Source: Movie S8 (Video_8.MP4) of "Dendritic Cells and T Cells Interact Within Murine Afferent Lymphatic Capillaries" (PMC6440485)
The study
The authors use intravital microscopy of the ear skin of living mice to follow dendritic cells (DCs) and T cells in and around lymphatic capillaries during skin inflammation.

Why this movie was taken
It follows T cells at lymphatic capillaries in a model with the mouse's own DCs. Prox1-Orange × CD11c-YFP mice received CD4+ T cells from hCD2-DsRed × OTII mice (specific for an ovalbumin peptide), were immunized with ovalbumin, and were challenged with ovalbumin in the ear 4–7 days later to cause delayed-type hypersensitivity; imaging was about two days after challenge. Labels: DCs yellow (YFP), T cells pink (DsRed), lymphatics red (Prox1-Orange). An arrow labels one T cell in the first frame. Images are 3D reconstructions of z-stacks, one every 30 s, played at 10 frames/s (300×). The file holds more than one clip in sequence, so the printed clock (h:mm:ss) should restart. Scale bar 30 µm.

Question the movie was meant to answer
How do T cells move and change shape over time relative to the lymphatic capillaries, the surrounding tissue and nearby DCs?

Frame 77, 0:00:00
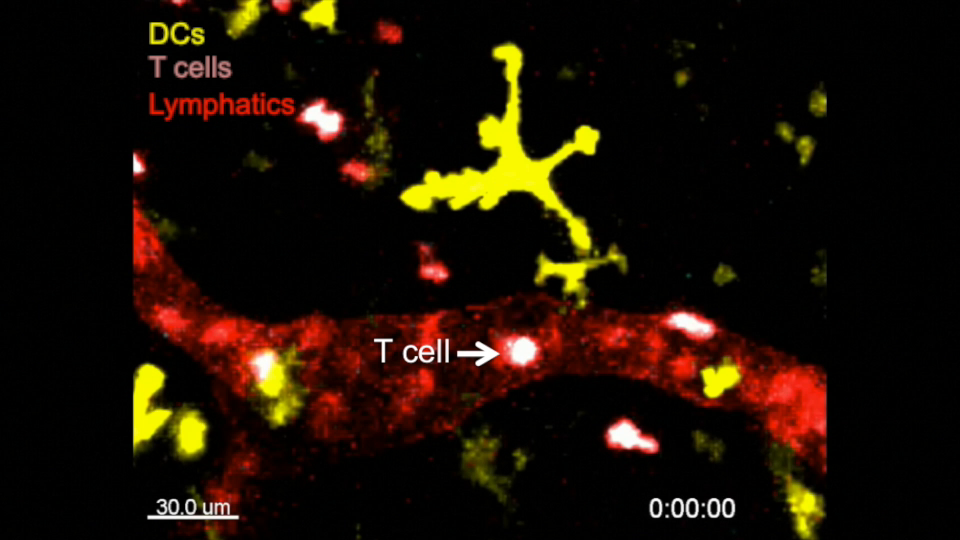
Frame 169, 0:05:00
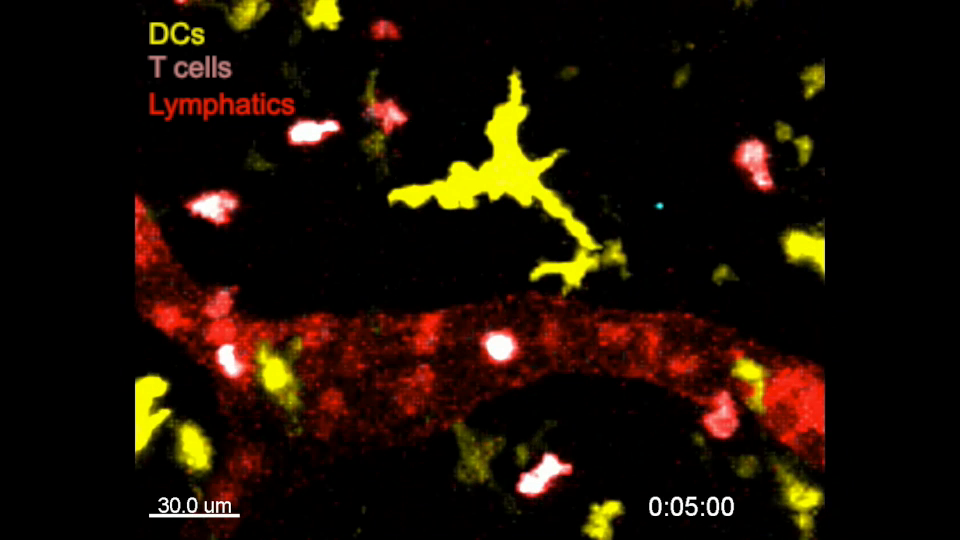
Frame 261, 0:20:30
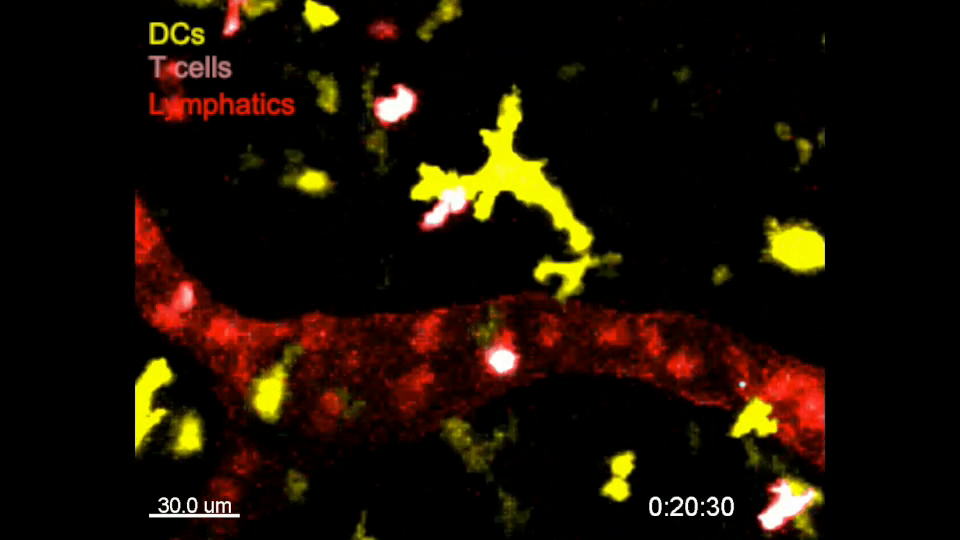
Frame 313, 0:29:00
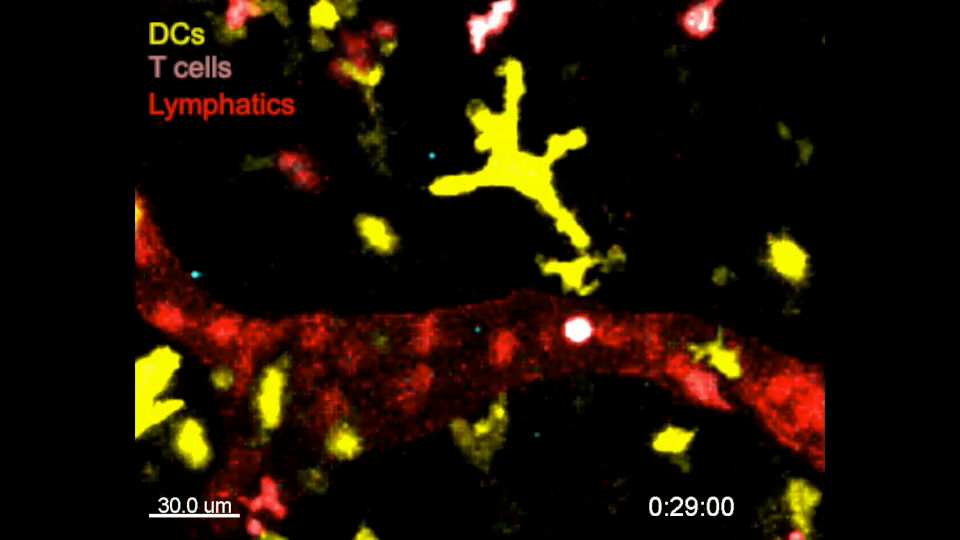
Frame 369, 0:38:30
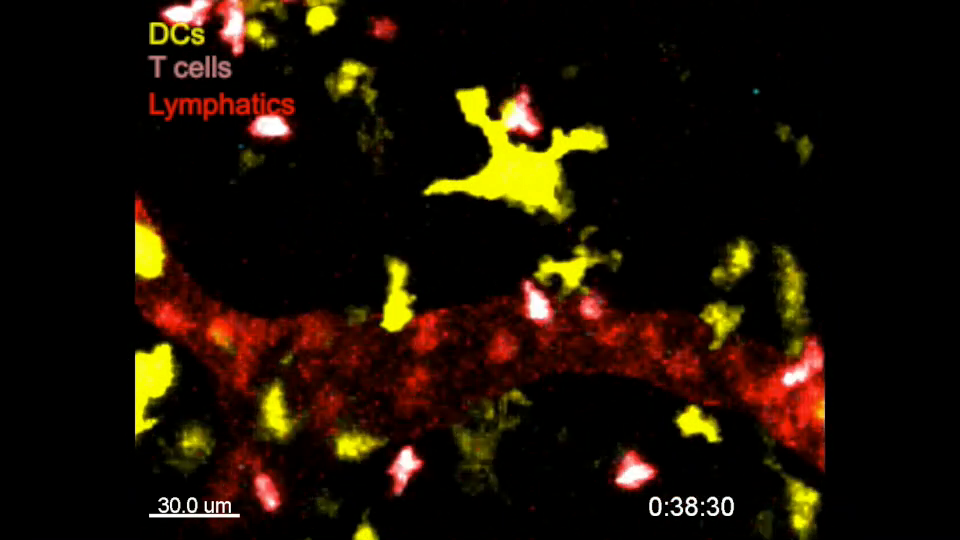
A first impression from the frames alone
Both T cell exits occur beside CD11c-YFP material sitting on the outside of the vessel wall. Seen: in clip 1 the small branched profile stays at the same wall spot for the whole clip, and the T cell emerges touching it. A second, dimmer T cell is at the same spot at 0:38:30-0:39:00. In clip 2 a dim YFP profile lies at the margin close to the later exit point at 0:00:00, shifts away by about 0:03:00-0:06:30, and faint YFP remains near the exiting cell at 0:17:30-0:24:00. Inference: perilymphatic DCs or macrophages may mark, hold open or chemically advertise preferred portals, or may simply settle where the wall is already permissive, as the pre-existing bulge hints. The notes treat the DC as something met on exit, not as a possible marker of the exit site. Chance is a real alternative with two events, and the clip 2 signal is weak.

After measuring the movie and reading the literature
Dendritic cells beside exiting T cells: unsupported
Only one of three T cells seen leaving a skin lymphatic had a clear dendritic cell beside its exit point at the time, and the paper's own still of that moment shows almost none of that dendritic cell, so the pairing is probably chance or different depth.

The first reader proposed that both T cell exits in Movie S8 occur beside CD11c-YFP cells on the outside of the lymphatic wall, which might mark or hold open the exit. The tests this needs (depth, depletion, wall staining, many exits) are not available. What can be counted is three exits: S8 clips 1 and 2, and T3 of Figure 4B followed in Movie S7. A clear YFP cell was near the exit point at crossing in 1 of 3.

Clip 1 is that one. The small branched dendritic cell is bright and almost motionless. The T cell begins to squeeze out 6-7 um along the wall from the nearest YFP, and its edge meets the dendritic cell, in projection, when it is about half outside. It had lingered near that cell for some minutes, which favours the idea; but it twice came to the wall closer to the dendritic cell and did not cross (frames 309 and 327). The dim second T cell under the foot passes across the vessel image to tissue on the other side and is not a shown exit.

In clip 2 a dim profile does lie at the later exit point when the clip opens, but it creeps away before the T cell blebs. At crossing the nearest clear YFP outside is over 20 um away. A speck of 25-42 grey levels stays at the spot; it overlaps the rim signal of T cells but is seen again after the cell leaves, so a dim fragment cannot be excluded. T3 in Movie S7 crosses about 20 um from clear YFP.

Against all other wall points, exit points are not unusually close to YFP at thresholds 30-60. At the lowest threshold, which picks up colour bleed, clip 2 often ranks close, so the test is not clean. It does detect the genuine early contact in clip 2.

Figure 4F matches frame 433 by eye, yet the small dendritic cell is missing apart from a faint smudge. In the movie it is about three times brighter than a cell the figure keeps, so dimming alone cannot explain it. Stacks were 30-60 um deep. I infer that the still uses fewer planes and that most of the small cell lies at another depth; a rendering difference remains possible.

The passages read in the paper report the exits but not outside cells. Macrophage-made exit hot spots are known for neutrophils in blood vessels. The idea is sensible, but for lymphatics these three exits do not support it; chance in projection is the best reading.

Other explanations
1. CD11c cells at the wall mark or open exits: about 7%. For: the stable DC 6-7 um from exit 1, the T cell lingering near it first, the early clip 2 profile. Against: 1 of 3 at crossing; two nearer wall approaches without exit; Figure 4F.
2. DC and T cell independently favour a permissive wall spot: about 13%. For: clip 2's exit is near a branch, and a YFP cell had been at the same spot before. Against: wall structure not stained; I did not measure the first reader's pre-existing bulge.
3. Other or undecided: about 5%.

Side questions, not exclusive with the above:
4. T cell drawn to the DC once outside: about 30%. For: projected contact at frames 435-441. Against: gone by 443; probably different depth.
5. The faint clip 2 speck is colour mixing or debris: about 55%. For: 25-42 levels overlaps the rims of T cells (ring 90th percentile 32); DsRed and mOrange filters overlap. Against: it is separate from the cell body and seen again at 765-783 after the cell has left, so a dim DC fragment at the exit is possible.
6. Figure 4F differs because of rendering or masking, not depth: about 30%.

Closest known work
PMC6440485 (source, opened): same exits; no claim about outside DCs found.
PMC10378177 (opened by passages), nearest idea: vessel-associated macrophages create local ICAM-1 hot spots for neutrophil exit from blood vessels in inflamed gut, lost on depletion. Same concept; differs in vessel, cell type and causal evidence.
PMC8161367 (opened by passages): review restating that T cells but not DCs exit, cause unknown.
PMC9672103 (abstract only): perivascular mast cells create neutrophil exit hot spots in venules.
PMC11294460 (abstract only): multicellular lymphatic junctions with CCL21 are preferred DC transmigration sites; no outside cell.
Left as new: only an untested idea, that outside CD11c cells mark T cell exit from lymphatics. I found no paper on it, but these movies do not support it.

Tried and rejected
Threshold 15 for the wall comparison: includes vessel-edge colour bleed, so not relied on, but it went against me in clip 2 (exit among the closest 6-11% of wall points in 5 of 9 sampled crossing frames; mean-window rank about 4-8 of 30) and in S7 (0.4-1.7 um at some frames). Dim second clip 1 T cell as a second exit: rejected. Frame drift: small DC stays within about 3 um. My first statement that the clip 1 cell met the DC only once fully outside was wrong: contact in projection begins half-out, frames 373-433. S7 rank by wall outline: not used, because the outline missed the right wall and ran into a dense DC field. Searches 21-24, 30-32 and 39 gave nothing closer.

